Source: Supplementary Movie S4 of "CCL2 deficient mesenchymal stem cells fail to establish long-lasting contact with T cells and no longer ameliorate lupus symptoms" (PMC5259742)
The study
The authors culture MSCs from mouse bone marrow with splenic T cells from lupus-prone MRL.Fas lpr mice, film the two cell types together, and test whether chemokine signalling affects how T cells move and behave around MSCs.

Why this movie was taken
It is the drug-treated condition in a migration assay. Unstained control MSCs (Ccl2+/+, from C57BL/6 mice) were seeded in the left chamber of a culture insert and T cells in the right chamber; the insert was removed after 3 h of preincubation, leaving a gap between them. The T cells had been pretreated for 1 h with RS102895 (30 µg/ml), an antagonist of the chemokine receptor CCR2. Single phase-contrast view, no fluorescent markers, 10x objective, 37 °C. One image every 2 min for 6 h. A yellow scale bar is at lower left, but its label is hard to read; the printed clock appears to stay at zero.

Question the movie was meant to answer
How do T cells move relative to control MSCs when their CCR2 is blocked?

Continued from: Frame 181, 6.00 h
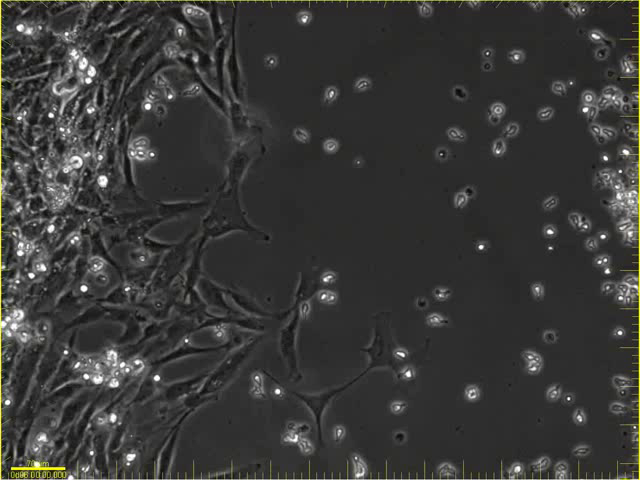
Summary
MSCs can secrete CCL2, which T cells normally sense through CCR2; the same group reports that human MSCs use CCL2 to attract mouse T cells [PMC7077055]. With that receptor blocked, T cells stayed motile throughout (about 5 µm/min in the gap) but never advanced as a population. By 0.30 h they were crawling and reshuffling, and by 0.57 h a few had reached the MSC border. From 1.10 h most gap cells turned, ran along the gap or went back. By 1.70 h they had spread from their dense edge, yet the space beside the MSCs stayed nearly empty. Individual runs toward the MSCs appeared from 2.37 h and arrivals rose around 3.23 h, but by 3.73 h departures largely offset them. Meanwhile the dense edge thinned: by about 3 h T cells covered roughly half as much of it as at the start, and they did not regain it.

Contact was mostly brief, although a group at the upper border persisted with exchanging members, probably held by integrins. T cells also repeatedly clumped and separated, and several rounded ones probably divided (by 0.20, 1.90, 2.53 and 4.93 h). The MSCs moved more slowly but changed the arena: one divided at 3.70 h and two more by 4.40 h, one pulled away from the sheet after 4.60 h, and by 6.00 h others appeared to close a bay around the upper border group.

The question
With CCR2 blocked, T cells move actively but without a sustained shared heading toward control MSCs. Some reach them, many turn or leave, and the dense T-cell edge thins and draws back instead of advancing. The movie answers the descriptive question fairly clearly: compare 0.00, 2.70 and 6.00 h, with dispersal without approach at 1.10 and 1.70 h, and exchange at the border between 3.23 and 3.73 h. Tracked gap cells showed no net drift toward the MSCs, if anything about 0.3 µm/min away.

It only partly answers whether CCR2 matters. This movie contains no untreated control. In two of four companion films of the same design (Movies S1 and S5), T cells drifted toward the MSCs and filled the gap, S1 most strongly; in S2 and S3 few reached them. S1 is probably an untreated control, but I could not read the conditions, and cell densities differ. The CCL2 gradient is invisible, a fall in edge coverage could include cell loss, and individual runs (2.37, 4.40 h) could reflect another receptor, incomplete or fading blockade, or chance persistence.

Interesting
First, one T cell, or a few in turn, apparently towed a dark, probably dead cell for about nine cell lengths (roughly 145 µm, by 4.77 h), then released it (by 4.87 h). It could reflect strong adhesion to dying cells, perhaps relevant in lupus. I am fairly sure of the towing, not its meaning. Death and phosphatidylserine labels, with integrin or phosphatidylserine blockade, would test it.

Second, MSCs divided, extended into the gap and formed a pocket around T cells by 6.00 h, one migrating free of the sheet. The divisions and spreading are clear; trapping is a guess. It may be ordinary gap closure or a response to T cells. Filming MSCs without T cells, or with T-cell-conditioned medium, and tracking T-cell escape would separate these.

Third, T cells formed files and clumps that dissolved within minutes, and two of the stationary rounded cells they gathered around then split in two (1.90 and 2.53 h). The turnover is clear; its cause is uncertain. It could be integrin-based scanning that competes with crossing, with mitotic cells as chance anchors because they stop crawling. Blocking LFA-1, with a live DNA label to mark dividing cells, would test this.

